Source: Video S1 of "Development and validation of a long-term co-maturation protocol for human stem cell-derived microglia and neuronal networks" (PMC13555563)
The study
The authors grow microglia made from human induced pluripotent stem cells (hiPSCs) together with Ngn2-induced glutamatergic neurons, also from hiPSCs, and with astrocytes (rat in the standard protocol). Microglia are added on day in vitro (DIV) 9, and the cultures are examined by imaging, sequencing and electrical recording.

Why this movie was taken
It is the live-cell part of the description of microglia and neurons in the co-culture; the related figure panel is from DIV 28. Imaging is by refractive index, in greyscale, with no fluorescent colour shown. Single panel. A printed label reads "frame rate: 12 sec", taken here as 12 s between images; total duration is not stated. Printed scale bar 20 µm. In the opening frame an arrow labels one cell at upper left "Neuron"; the other cells and fibres are not labelled in the two frames checked. No treatment is mentioned.

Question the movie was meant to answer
How do microglia and their processes behave over time within the neuronal network, and what, if anything, happens between them and neurons?

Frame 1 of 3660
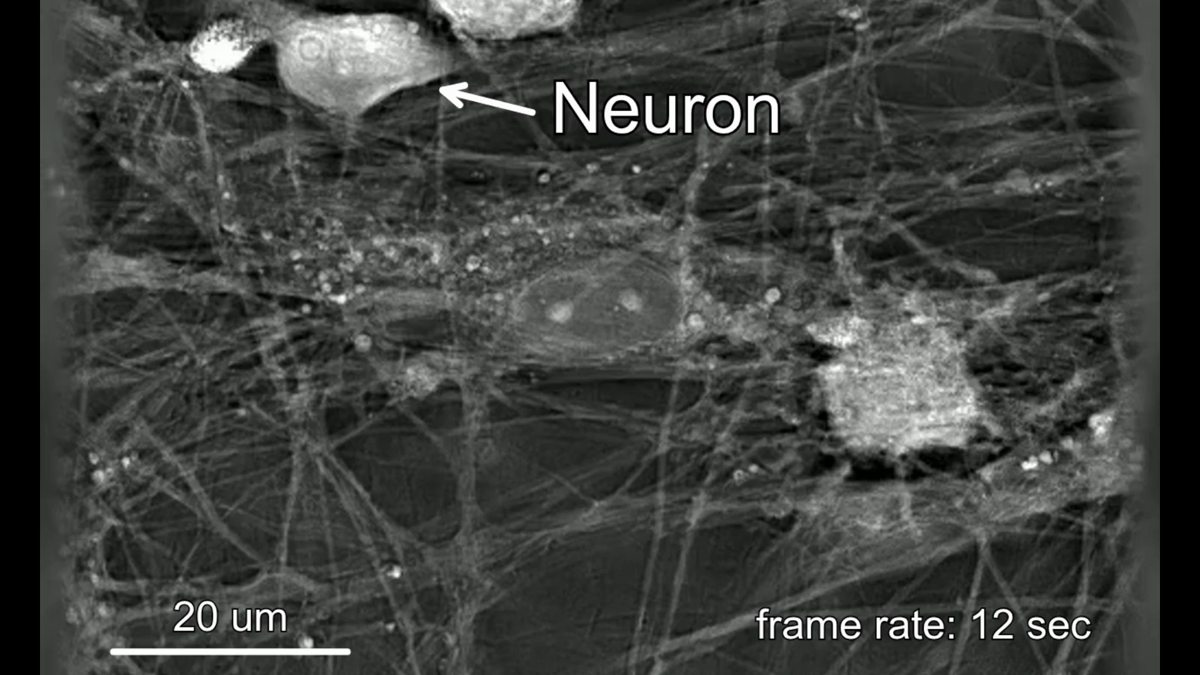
This co-culture rebuilds a small piece of brain tissue: Ngn2-induced human neurons wire into a glutamatergic network, astrocytes support it, and hiPSC-derived microglia patrol it. Contrast comes from refractive index, so cells dense in protein or lipid stand out without labels. The labelled neuron has a smooth, compact soma about 13 µm across, with a round nucleus faintly visible, and it sits above a mesh of thin fibres that are probably mostly axons and dendrites, with some glial processes among them. The large, flat cell in the centre spreads so thinly that its oval nucleus and two nucleoli show clearly. It is probably an astrocyte, and the many granules beside the nucleus are likely lipid droplets or endolysosomes.

The dense, ragged-edged cell to its right, with short projections reaching into the mesh, is my best candidate for a microglial cell, though its identity is a guess until it moves. In brain, microglia extend and retract actin-driven processes within minutes, sampling synapses and clearing debris. Images 12 s apart should be fast enough to test whether this cell does the same and whether it touches neurons. For now the network looks continuous and the labelled soma intact; a single frame cannot show surveillance, contact or engulfment.

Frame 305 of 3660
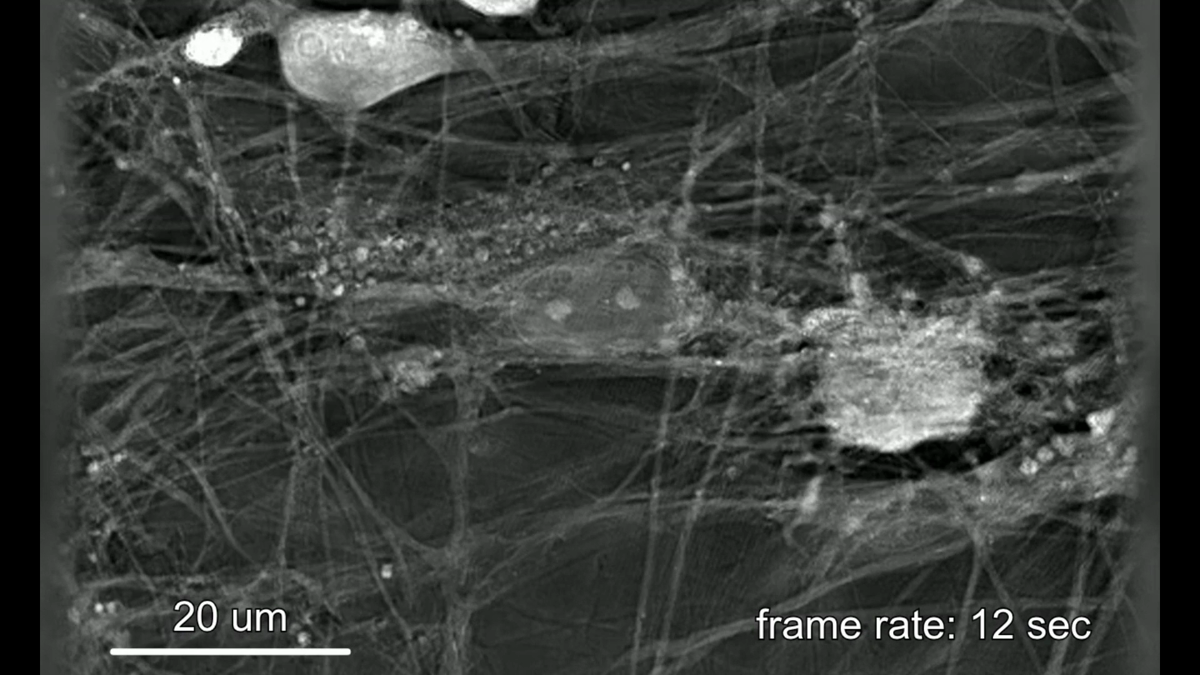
The microglial cell is surveying from a fixed post: its soma stays put while its processes are remodelled around it. The movie's own labels now confirm this cell as microglia and the flat granular cell as an astrocyte. A broad protrusion pushes out on the side away from the astrocyte, then shrinks back. Another reaches toward the fibre bundle below and later thins to a short stub, while the process toward the upper fibres ends up longer and beaded. Extension in one direction alongside withdrawal in another suggests local actin assembly and disassembly rather than migration, as in surveying microglia in brain.

The processes overlap neurites, but those fibres remain continuous and the labelled neuron keeps its shape, so contact is plausible and damage is not evident. Round granules between astrocyte and microglia are no longer visible there; transport, loss of focus or microglial uptake could each explain this, and no engulfment is resolved.

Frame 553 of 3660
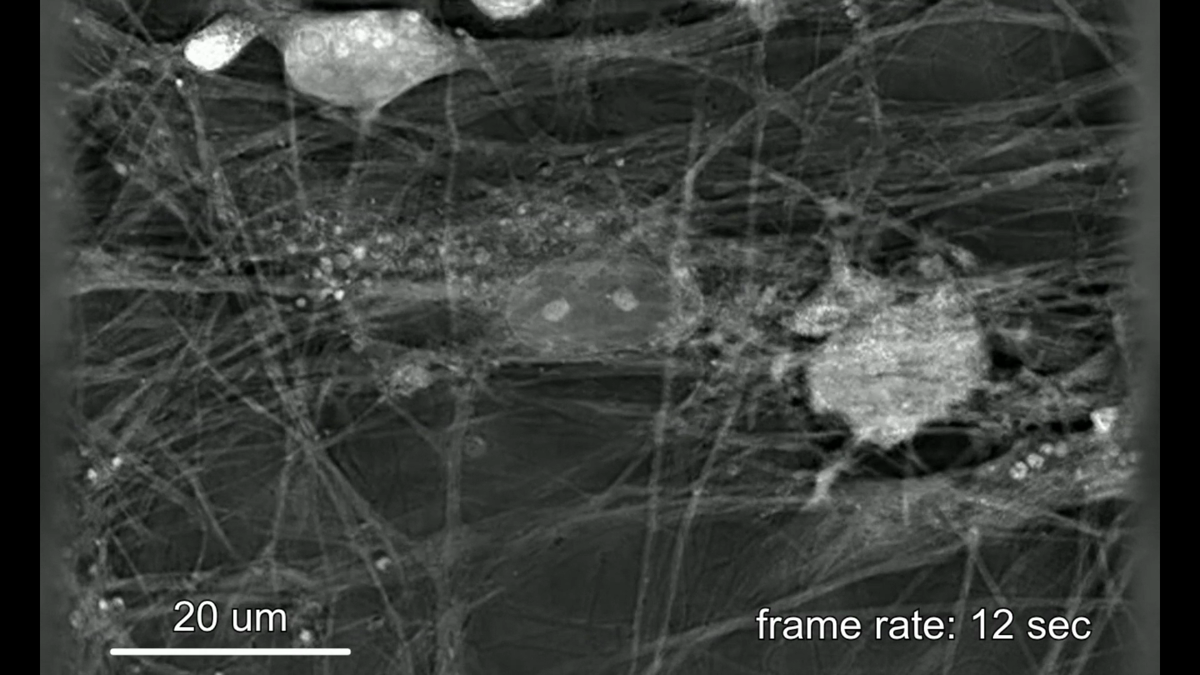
The microglial cell keeps its post, skews its soma into a lozenge and then rounds it again, and concentrates process remodelling at a few repeatedly used sites. Its process toward the fibre bundle below did not keep withdrawing, as the earlier stub suggested: it becomes a clear rod joined to the soma, swells at the tip, thins, then ends broader and slightly forked on the bundle. A second, shorter protrusion beside it comes and goes. Toward the upper fibres, processes thicken, thin and split, and one side arm briefly reaches a beaded spot before receding. Such reuse probably reflects adhesion to neurites or matrix holding a process while actin turnover reshapes its tip.

A granular oval body about 5 µm long becomes distinct beside the soma on the astrocyte side and persists. It could be a microglial lobe, a neighbouring fragment or ingested material; no uptake is seen. The granule cluster on the bundle remains, and nearby neurites and the labelled neuron stay intact, which fits sampling better than removal.

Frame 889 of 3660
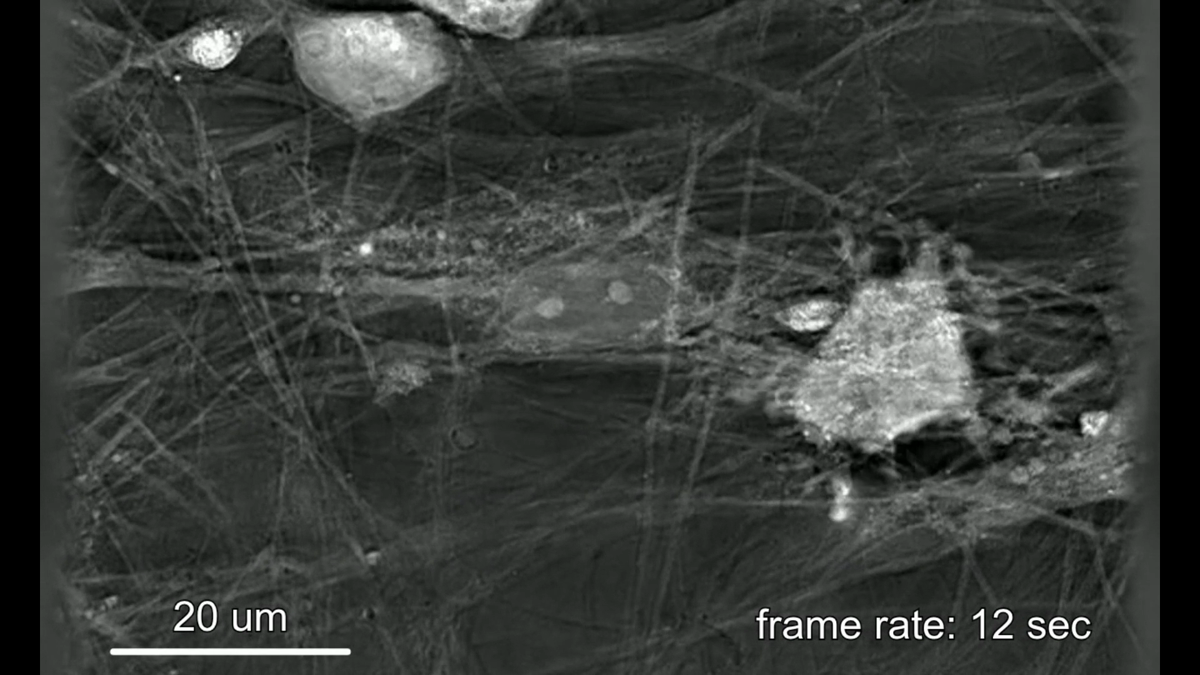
The microglial cell is still anchored while its cell body keeps changing shape: a rounded soma becomes angular, narrowing toward the upper fibres and broadening on the astrocyte side at its base. Probably cortical actomyosin tension and uneven adhesion to the mesh pull it into this shape. Toward the lower bundle, the single rod gives way to two thin processes, then a branched set, and finally a bright beaded remnant with no visible link to the soma. This could be a retracting tip still stuck to neurites, a shed fragment, or a process whose shaft is out of focus.

The granular oval body now stands apart from the soma, weakening the idea that it was ingested material; a separate fragment or a lobe joined out of plane remains possible. The bundle's granules fade late, along with many astrocyte granules and fibres, so a focus shift explains this better than uptake.

The labelled neuron changes too. It draws in its tapered end and rounds, while its arched link to a dense, mottled oval body beside it becomes fainter. Neurite withdrawal and the focus shift could both contribute. A dense cell slides in at its upper edge near the end.

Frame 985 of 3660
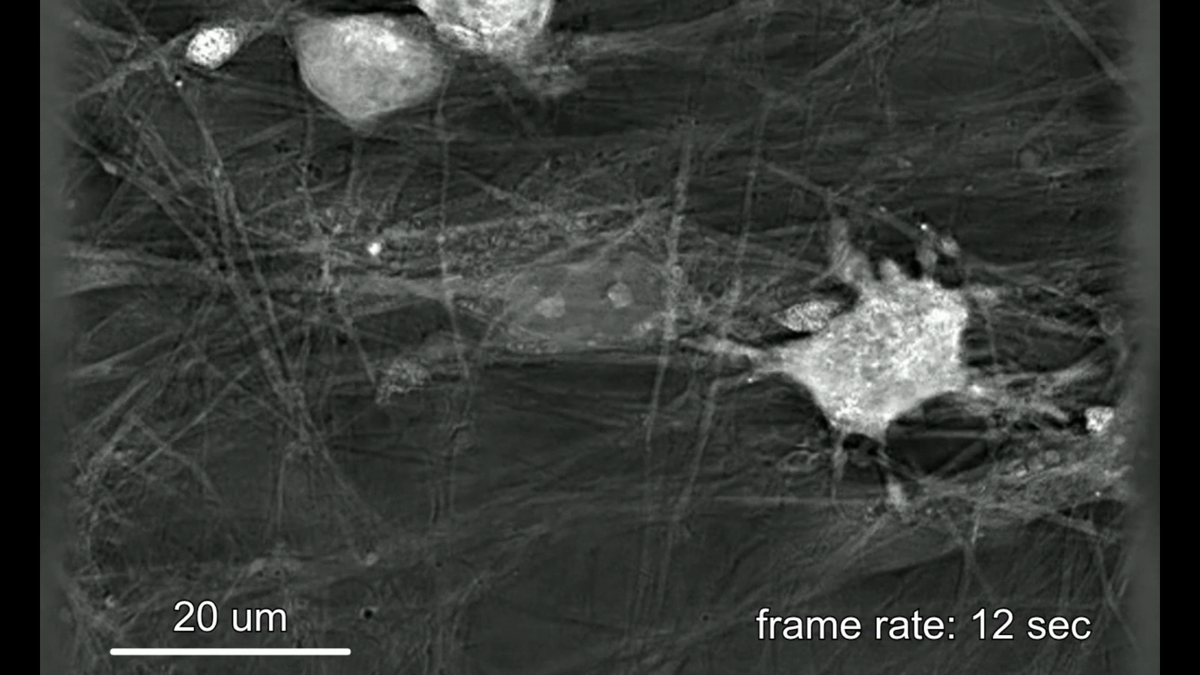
The microglial cell redistributes its mass from a broad, angular body into a compact soma with several tapered arms, still without leaving its post. Its edge curves inward between the arms, which suggests cortical actomyosin tension pulling against a few adhesion points. One arm now extends along fibres toward the astrocyte's margin. Toward the upper fibres, a thick process thins and sprouts a fine branched tip that soon recedes, while its neighbour widens.

The beaded remnant on the lower bundle becomes a rod continuous with the soma again, so my shed-fragment reading now looks unlikely. That rod then fades and breaks into a bulb and thin strands, as a second process beside it reaches the bundle and broadens at its tip: sampling shifts to a nearby site.

Next to the labelled neuron, a dense cell moves further into view and spreads a ragged fringe, possibly a second microglial cell. It abuts or overlaps the neuron, whose soma stays intact; no engulfment is visible.

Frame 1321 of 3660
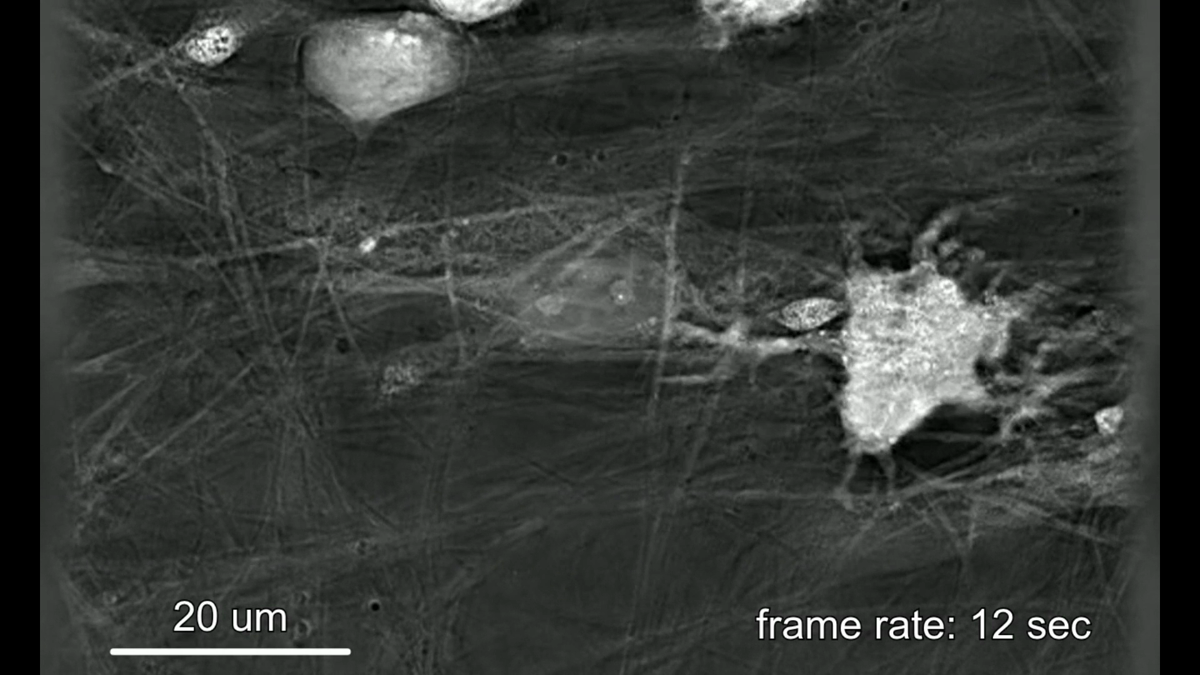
The microglial cell keeps probing by turning over its contacts, and its cytoplasm follows them. Toward the lower bundle, two thin processes give way to a branched one, then the soma itself bulges down and a broad, diffuse extension reaches the fibres. This shrinks to a bulb-tipped stalk, then to short thin processes: a full cycle of advance and withdrawal, probably actin-driven protrusion followed by actomyosin retraction.

On the astrocyte side, the cell's broad tapered flank frays into several projections and ends as a slender, branched arm to the astrocyte's margin. The far end stays put while the flank draws back, so the arm is probably tethered there, though some of it may be astrocyte or neurite.

The granular oval body remains separate even as the soma presses alongside it, arguing against uptake. The ragged cell above the labelled neuron pulls its fringe out of view but stays at the edge of the field, so whether they remain in contact cannot be told; the neuron's soma stays intact and the faint link to its dense oval neighbour is barely visible. Another dense, ragged cell enters farther along the upper edge; its identity is uncertain.

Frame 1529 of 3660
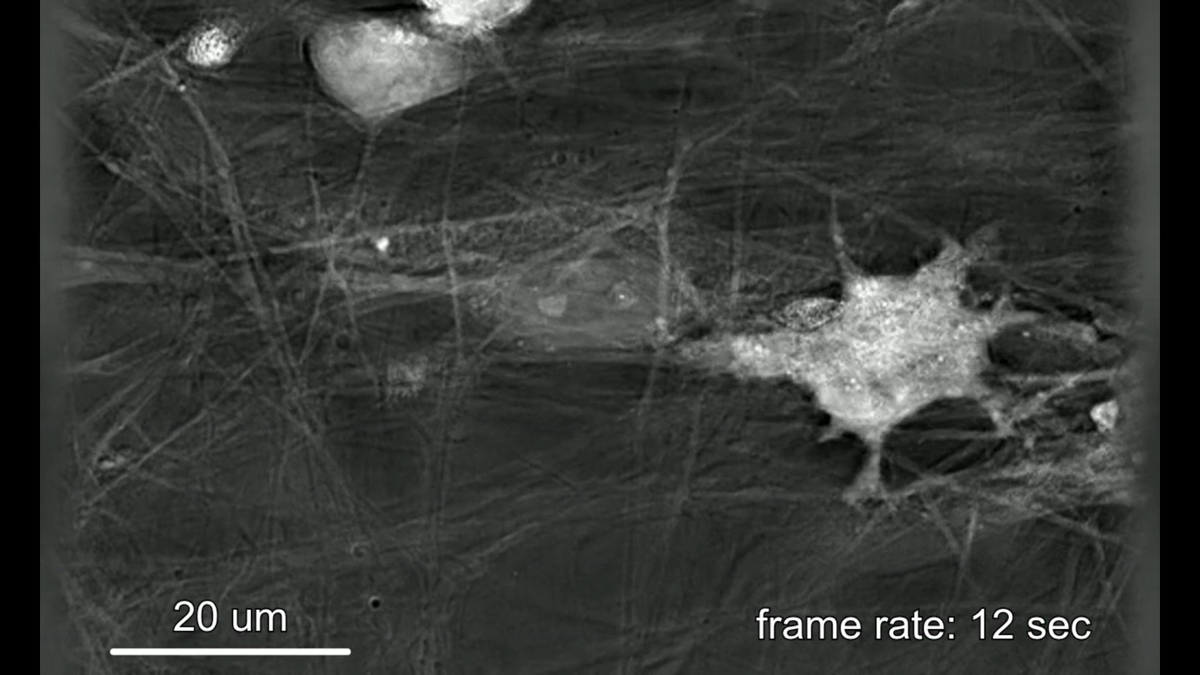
The microglial cell fills an exploratory tether with cytoplasm. Its slender process to the astrocyte's margin holds its line while the soma changes shape, then late in the interval cytoplasm enters that path as a broad, granular lobe. This strengthens the view that the arm is at least partly microglial and anchored at its far end; probably adhesion there lets actin growth and cortical contraction drive cytoplasm along it. Whether the filled arm will last is not yet shown.

Toward the upper fibres, curled, bulb-tipped processes give way to a straight spike and a broad branched arm. Toward the lower bundle, thin processes shrink to a beaded patch with no visible link, then a stalk returns and spreads a foot on the same fibres, repeating the earlier cycle of reuse.

The granular oval body dims as the lobe passes beside or over it; overlap or focus could explain this, so uptake is not shown. The labelled neuron stays intact, its lower neurite now clearer, probably through focus. The ragged cell farther along the upper edge has largely left view.

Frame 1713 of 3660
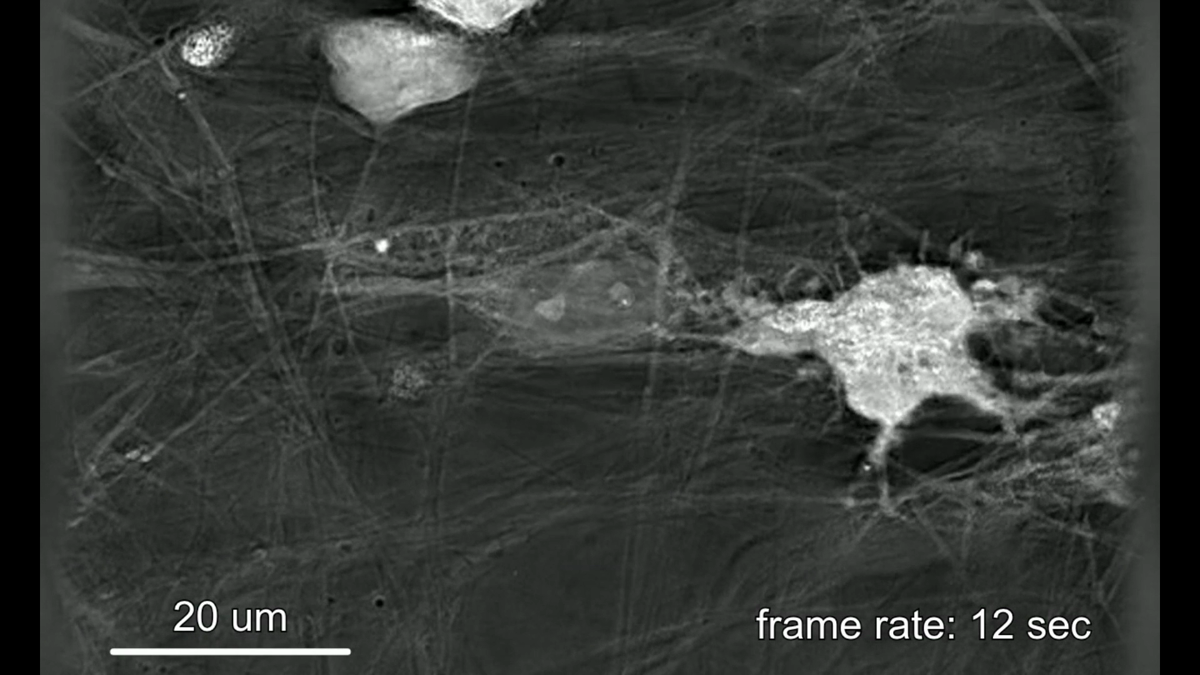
The microglial cell is shuttling cytoplasm in and out of anchored arms. On the astrocyte side, its broad lobe soon drains to a slender strand, then branches, and only late refills as a tapered arm along the same path. Above it, a lacy set of granular projections spreads toward the astrocyte's margin. These are probably thin microglial ruffles, though some may belong to the astrocyte.

Toward the lower bundle, the stalk forks, curls, shortens and regrows without visibly losing its link to the soma, a steadier contact than in earlier cycles. Toward the upper fibres, branched processes shrink to short, thin spikes as that side of the soma rounds, while a broad extension forms on the side away from the astrocyte and then narrows. Actin turnover plus cortical tension would explain these changes.

The granular oval body becomes distinct again, so its dimming was not uptake; it ends pressed against the soma. The labelled neuron shifts slightly but stays intact.

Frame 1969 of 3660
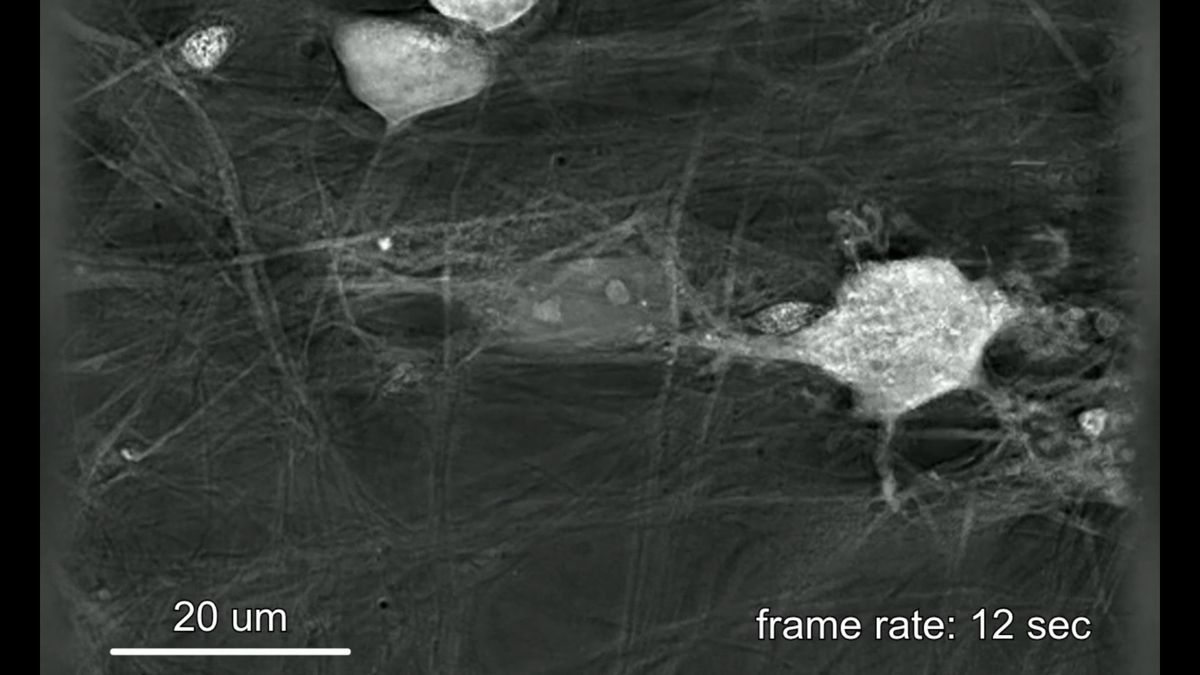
The microglial cell pours cytoplasm down to the lower bundle and takes it back, without leaving its post. The stalk there dissolves into diffuse ruffles and briefly re-forms, then a leaf-like lobe hangs beside a beaded patch with no visible link to the soma while a long, thin process shoots past the bundle. The soma next bulges down onto the fibres, then withdraws to a thin thread that finally thickens into a footed stalk. A thread that survives retraction and is refilled supports adhesion to the bundle, with actin growth rebuilding the process along it.

Toward the upper fibres, the soma rounds almost smooth, grows several blunt fingers and ends with a curled, branched tuft. The lacy projections withdraw and the astrocyte-side arm thins, branches and refills, leaving the granular oval body clearly separate, again arguing against uptake.

The labelled neuron becomes teardrop-shaped but stays intact. The dense cell remains at its upper edge, showing more and less of itself as it moves; contact or overlap is possible, and microglial identity remains unproven.

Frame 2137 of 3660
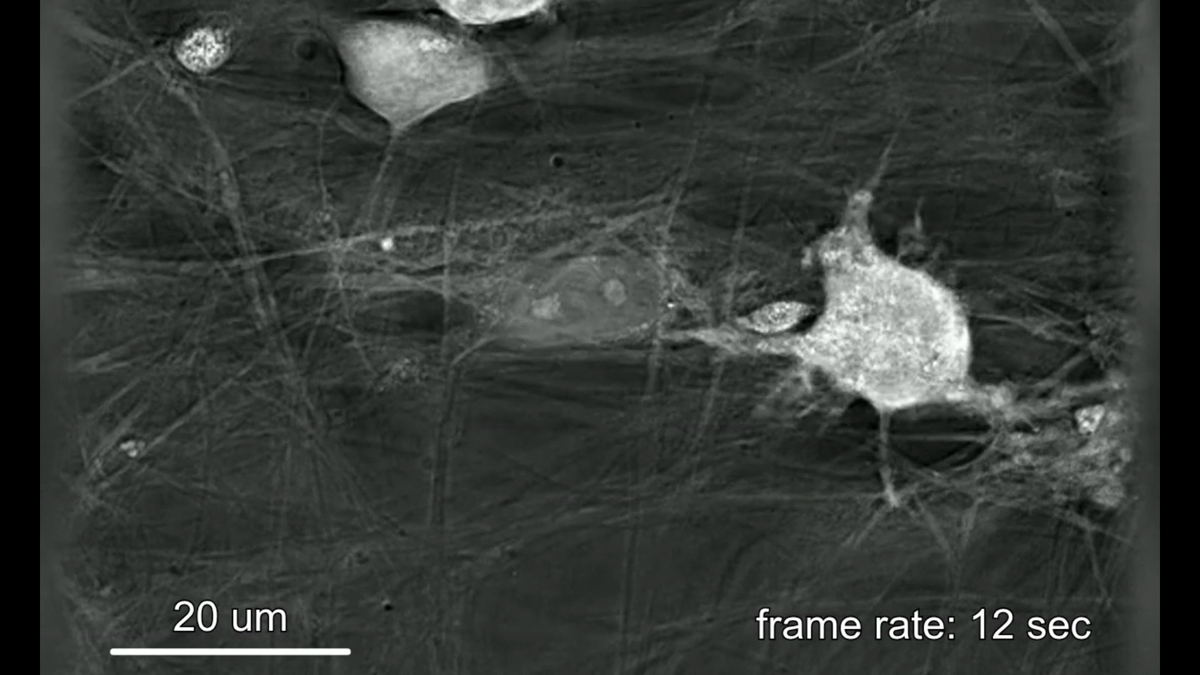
The microglial cell contracts toward a rounder shape, then sends cytoplasm back out toward the upper fibres. The curled tuft there straightens into a thin process, while the blunt projections beside it come and go as the soma rounds almost smooth. Later a lacy, granular, branched extension appears above the soma with only a faint link to it, and by the end a broad arm tapering to a spike occupies that side, with the soma stretched behind it. Probably a thin actin-rich protrusion explores first and cytoplasm follows once it holds, the same order as in the astrocyte-side arm.

The stalk to the lower bundle thins and fades midway but persists, keeping its foot on the same fibres while the soma changes shape above it. This supports a lasting adhesion there, though not a synaptic contact.

The soma briefly presses against or over the granular oval body, then curves away and leaves it whole, so contact did not lead to uptake. The labelled neuron stays intact, with the dense cell still at its upper edge.

